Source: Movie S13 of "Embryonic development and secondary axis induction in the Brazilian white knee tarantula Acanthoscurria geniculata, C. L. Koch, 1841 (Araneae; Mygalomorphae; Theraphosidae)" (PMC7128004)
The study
The author describes tarantula development in live and fixed embryos, and uses tissue grafting and bead insertion to test what the cumulus (a migrating group of signalling cells in early spider embryos) and BMP signalling do in body patterning.

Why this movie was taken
It follows one embryo given a local source of BMP. At stage 5 the vitelline membrane was cut, and an agarose bead (blue; 150-300 µm) soaked in recombinant human BMP4 was pushed below the ectoderm of the germ-disc, opposite the embryo's own cumulus. The dechorionated embryo lies under halocarbon oil and is filmed live in bright field at about 25 °C, with a clock in minutes; frame interval not stated. It was fixed at stage 9 and stained with Sytox green (nuclei, shown cyan); lateral, anterior and posterior views end the movie. Scale bar in the fixed view 500 µm. Labels: ch, chelicera; pp, pedipalp; L1-L4, walking legs; saz, segment addition zone.

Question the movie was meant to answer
How does an embryo develop after receiving a local source of BMP4 in the germ-disc, and how are its body regions and appendages arranged at fixation?

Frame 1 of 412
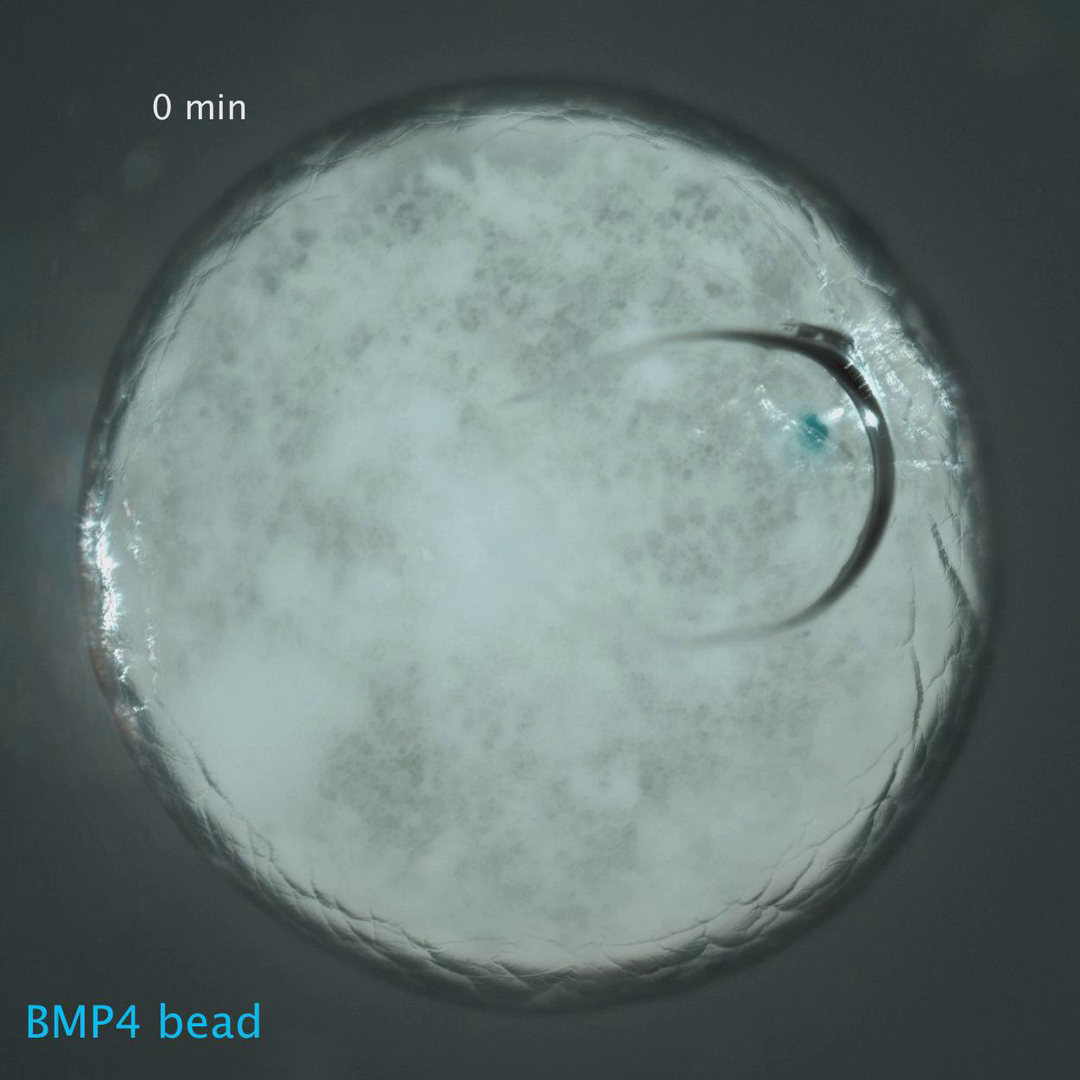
The tarantula embryo is a large ball of yolk carrying a sheet of embryonic cells, the germ-disc, on one side. From work on other spiders, the disc starts out radially symmetric, its centre being the future posterior and its rim the future head (PMC4982120). The cumulus, a cluster of cells beneath the ectoderm, breaks that symmetry by migrating from the centre toward the rim while secreting the BMP ligand Dpp. Overlying ectoderm that receives the signal becomes dorsal, the disc opens there, and the germ band forms on the side away from it, where BMP activity stays low and inhibitors such as Sog act.

The bead tests whether BMP alone can stand in for a cumulus. BMP4 is a vertebrate relative of Dpp, and placing it opposite the native cumulus gives the presumptive ventral side a dorsalising signal. If BMP is sufficient, a second dorsal field might open, and the tissue between the two sources might form two axes.

At 0 min the embryo has no segments or limb buds, but its organising regions can already be told apart, because massed cells look pale and smooth and hide the dark yolk granules. The broad pale mass in the middle of the view is probably the primary thickening, the disc's centre. A separate smooth pale patch near the flank opposite the bead is probably the native cumulus, well on its way to the rim. Around the thickening, it lies about 170 degrees from the bead, so the two BMP sources oppose each other. The dark arc near the bead is probably an edge of membrane or fluid, not tissue, and no response to BMP4 is visible.

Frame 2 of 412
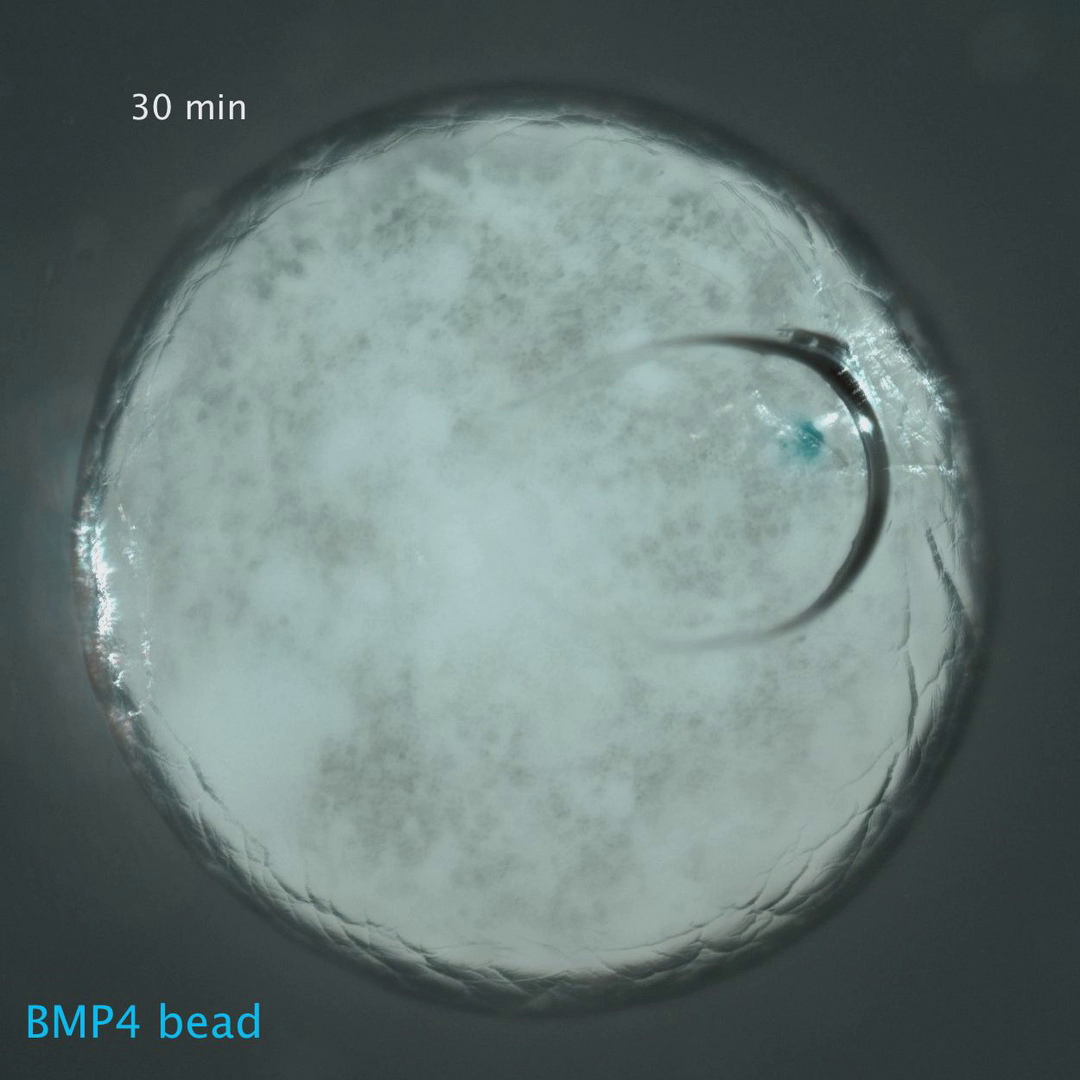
The embryo shows no patterning response in the first 30 minutes: there is no second opening, no tissue thickening and no distinct cell cluster near the bead. Opposite it, the probable native cumulus persists as a smooth pale patch, so both BMP sources are now in place together. The bead keeps essentially the same place relative to the cut membrane, though a little more of it shows through. It may be settling in the wound, but the difference is too small to show that cells are moving it.

This quiet start does not mean BMP4 is inactive. In the house spider, ectoderm already has active BMP signalling from early stage 5, yet the disc opens only at late stage 5, once the cumulus reaches the rim (PMC5574703). Changes in transcription, cell fate and tissue shape therefore lag behind the signal. Ectoderm near the bead may already be receiving it, which bright field cannot reveal.

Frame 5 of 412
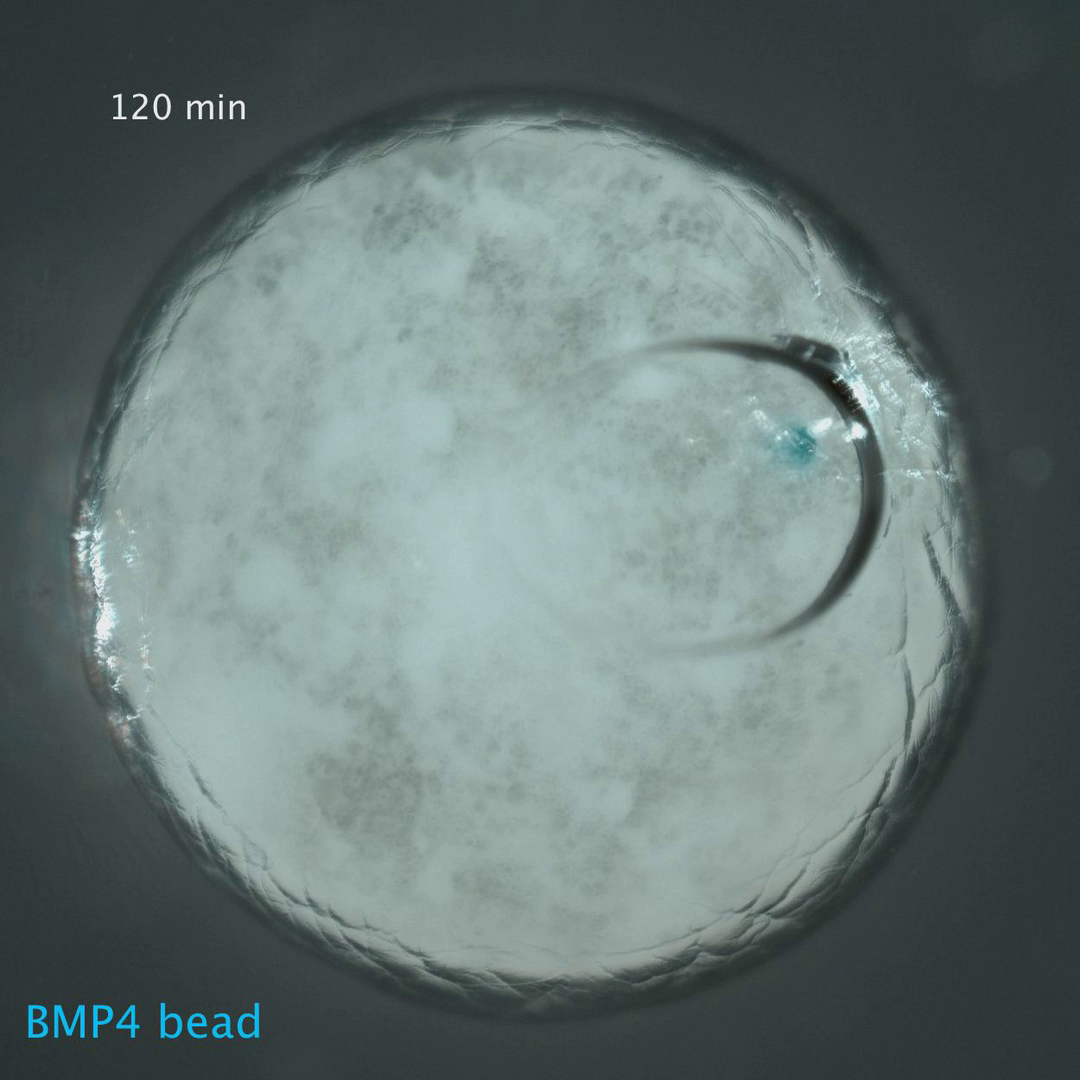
The native cumulus is leaving the disc surface in view, while the tissue at the bead still shows no response two hours into the recording. The smooth pale patch opposite the bead has faded to little more than half its initial contrast, and its inner edge has drawn back toward the flank, letting yolk granules show between it and the primary thickening. The cumulus is probably completing its migration toward the rim, beginning to disperse, or both.

Around the bead, no opening, thickening or cell cluster has formed. The bead has crept very slightly away from the cut edge while the creases of the membrane beside it have stayed put. It therefore seems to move with what lies under the membrane, as expected for a bead lodged below the ectoderm, although passive settling would look the same.

The embryo keeps its round outline and shows no growing leak at the wound, which suggests it is tolerating the operation. Any BMP4 response at this stage would be molecular, such as Smad activation and new transcription in nearby ectoderm.

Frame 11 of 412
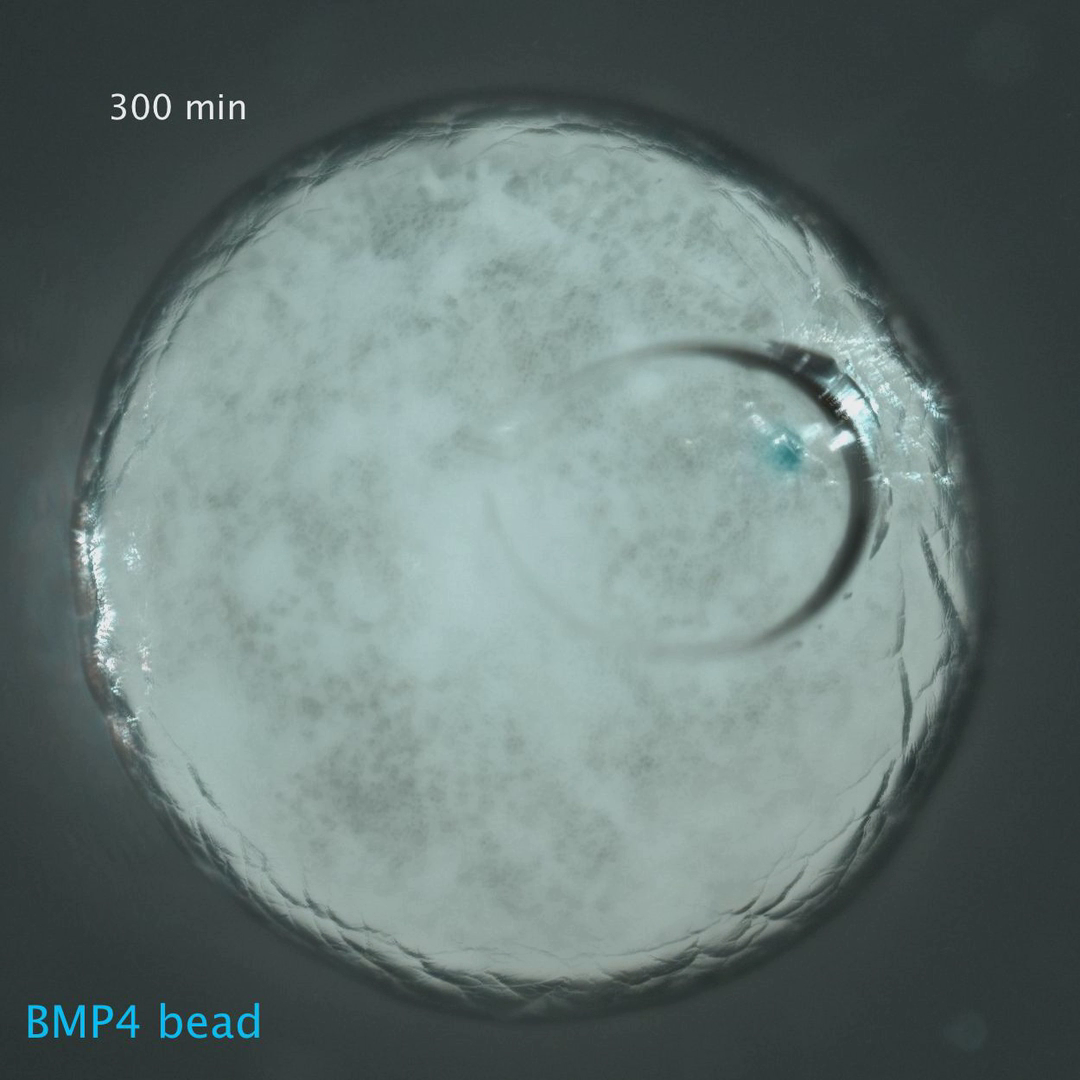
The native cumulus has almost disappeared by five hours. Its smooth pale patch continues to retreat against the flank and fade, and yolk granules emerge where it lay, while the primary thickening stays pale and bright. In another embryo of this species the cumulus also goes as it reaches the rim, so this is probably normal arrival and dispersal, and the bead has not stopped it.

The side with the BMP4 bead shows no second opening, thickening or cell cluster. Judging from other animals, five hours is ample for BMP receptors to activate Smads and new transcription. If the ectoderm is responding, its change of fate has not yet become a change of tissue shape.

The bead continues its slow drift inward from the cut edge while the creases outside the wound stay fixed. The dark arc beside it shifts slightly the same way and now curves round into a nearly complete, smooth outline. That favours a drop of fluid or oil lodged at the wound, and its settling could carry or refract the bead, so the drift is not evidence of cell migration.

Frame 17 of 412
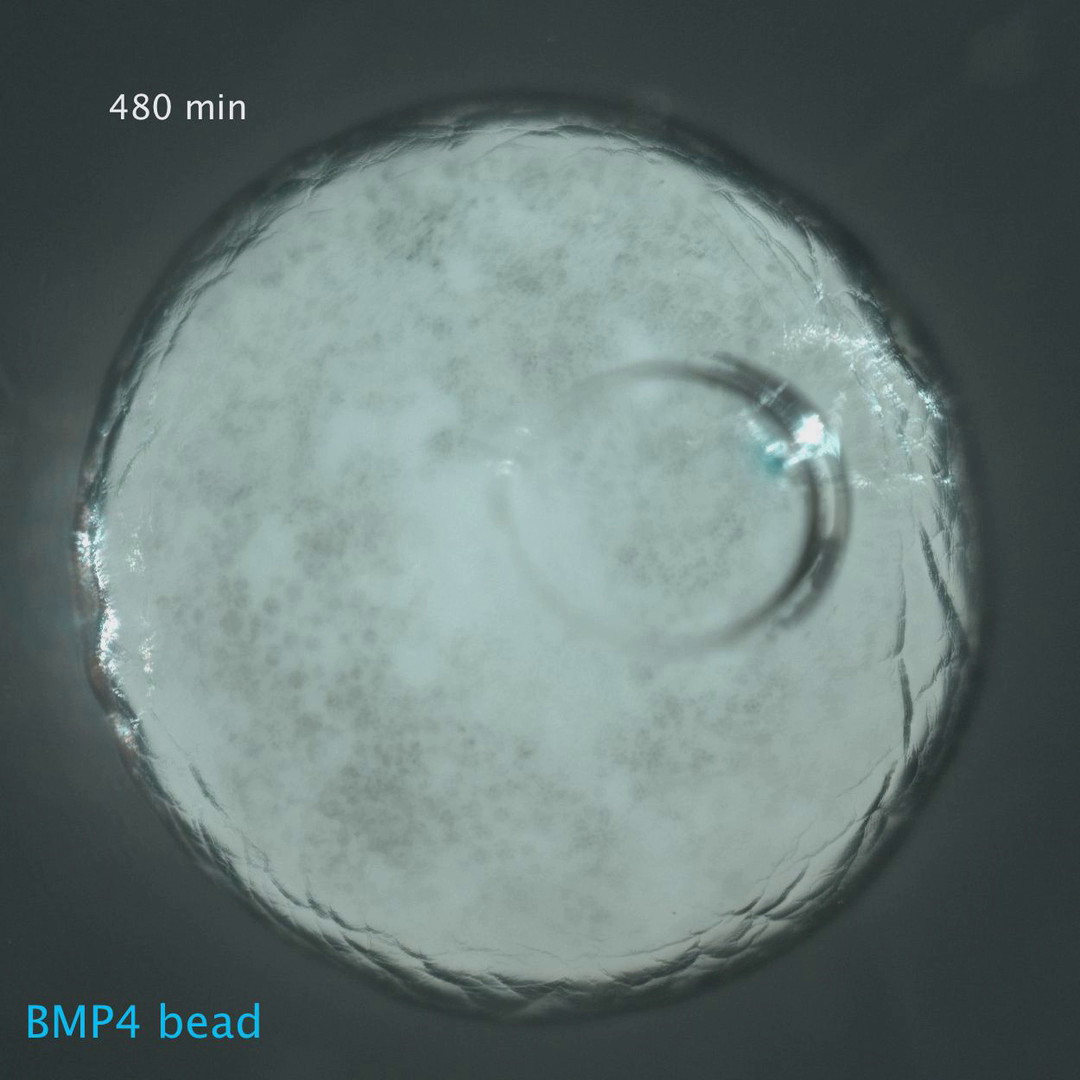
The embryo is beginning to change where its own cumulus arrived: the smooth pale patch is gone by about seven to eight hours, and distinct dark yolk granules now occupy its place. Thinning of the cell layer over the yolk would expose granules in this way, so this is probably the native dorsal field starting to open on schedule. Bright field cannot identify the cell fate itself.

Around the bead there is no comparable opening or thickening. The ectopic BMP source was supplied later than the native one and lies in different tissue, so its response may lag.

The wound also changes abruptly. The smooth ring and the bead stay almost still until 450 min, then by 480 min the ring's wound-side edge has jumped inward and doubled, and the bead appears shifted with it. A long hold followed by an abrupt slip is what a pinned drop of fluid or oil would do, whereas migrating or spreading cells should advance steadily.

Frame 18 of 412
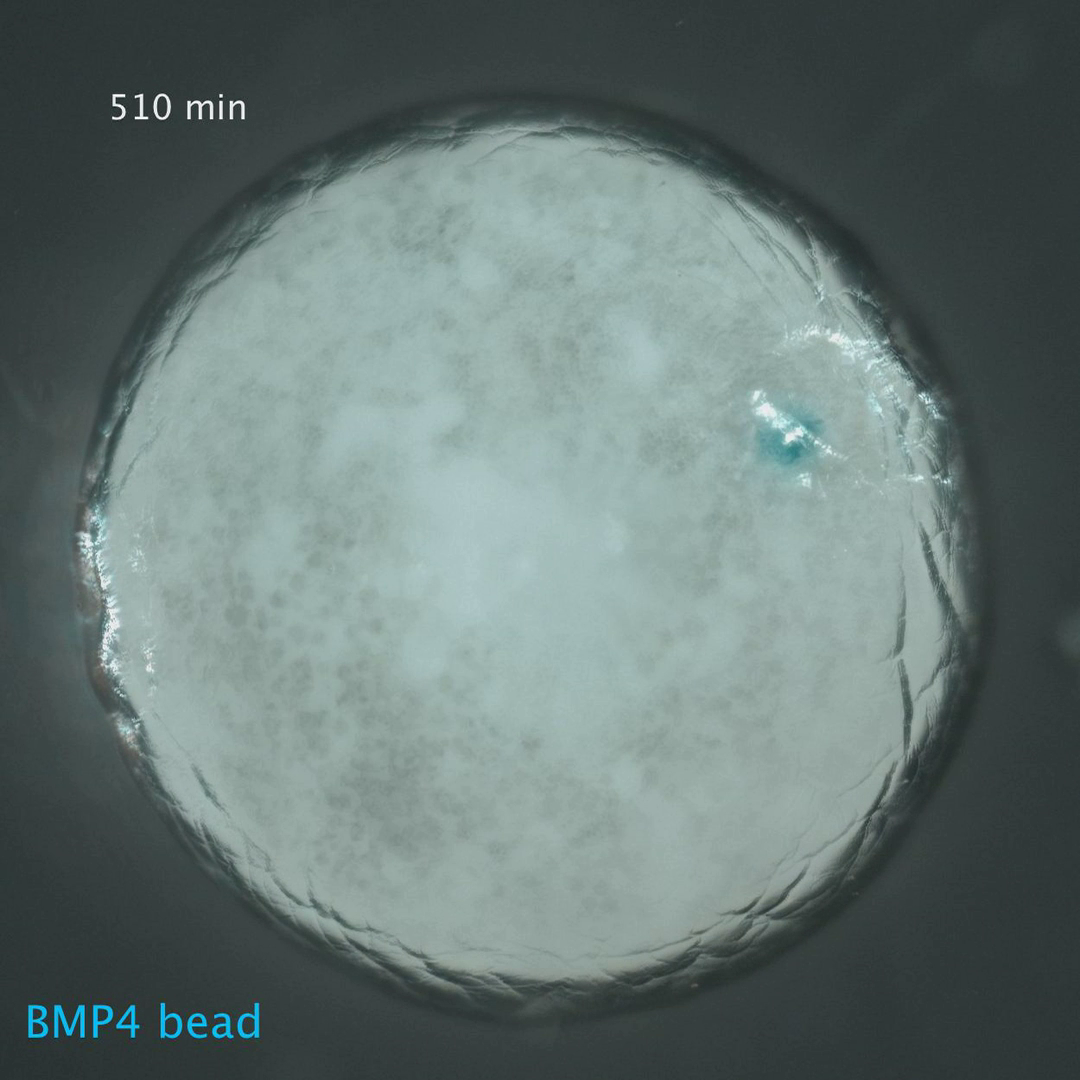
The embryo itself barely changes in these 30 minutes, and still shows no second opening or thickened tissue around the bead. What changes is above it: the smooth ring disappears completely, while the embryonic pattern, the outline and the membrane creases beyond the wound stay nearly the same. Tissue could not vanish so cleanly, so the ring was almost certainly the edge of a fluid drop or bubble resting on the embryo, which has now merged with the oil or slipped away.

With it gone, the BMP4 bead appears as one compact patch beneath the bright creases at the cut, still lodged where it can supply ligand to nearby ectoderm. The bead's earlier small drifts and its shift at 480 min may therefore have been partly refraction by the drop, and should not be read as tissue movement.

The pale primary thickening still occupies the centre, and the granule-rich region stays where the native cumulus disappeared, so the asymmetry between the two sides of the disc is unaffected by the loss of the drop.

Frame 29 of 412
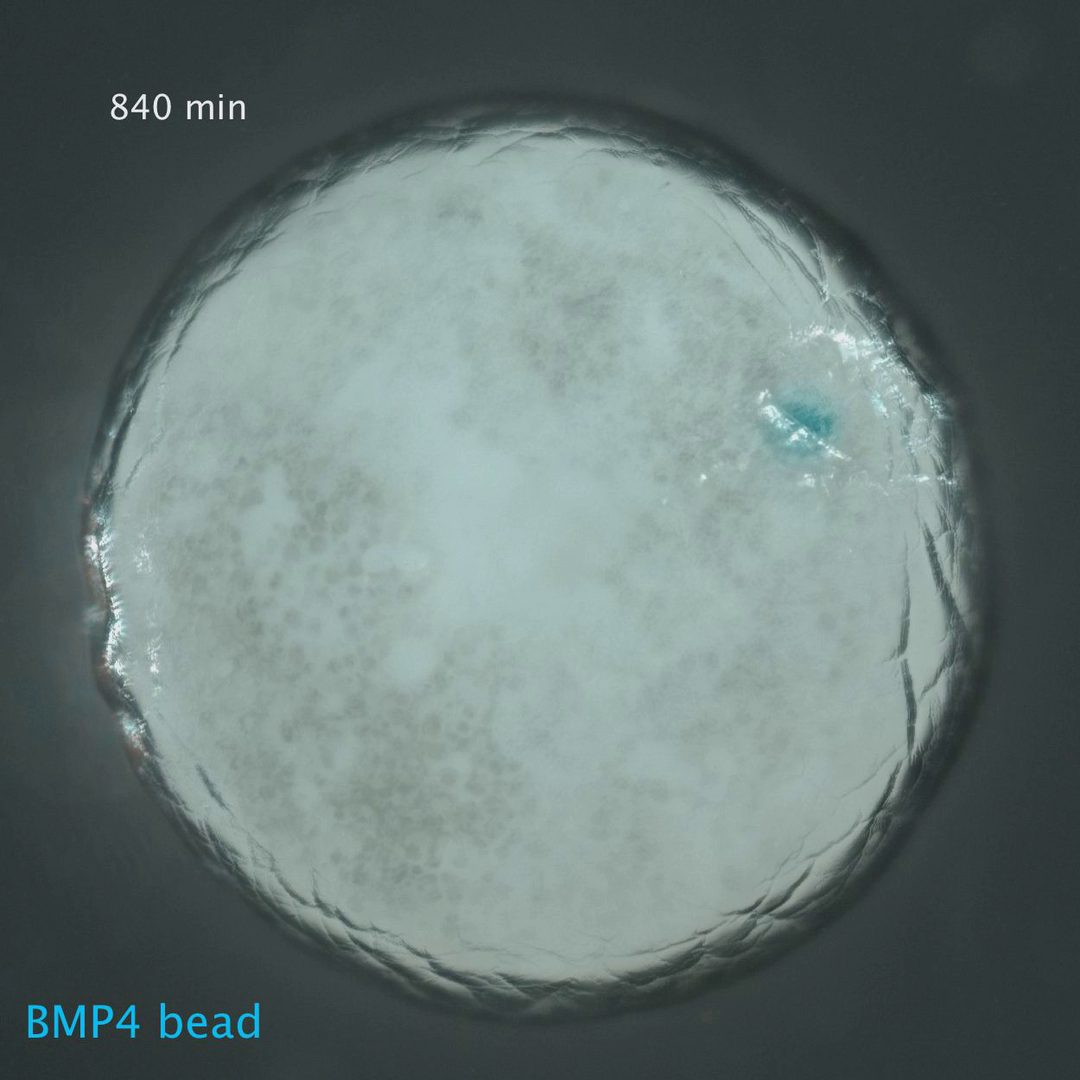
The embryo is probably enlarging its native dorsal field on the side opposite the bead. There, dark yolk granules stand out more crisply over a broad region around the former cumulus, as expected if the overlying cells thin and spread. The pale thickening keeps its place as a bright mass beside this region, although its outline changes slowly. Granules rising toward the surface could contribute.

The tissue around the bead has neither opened nor thickened into a recognisable structure at 14 hours, so any dorsalising response to BMP4 remains hidden from bright field.

The bead has crept by about a third of its own width toward the cut edge, while the glints and creases of the overlying membrane have stayed almost fixed. The shift builds up gradually and there is no longer a drop to refract the view, so the bead is probably moving beneath the membrane. Shifting yolk, settling or movement of the surrounding cells could all cause this, and the small displacement cannot separate them.

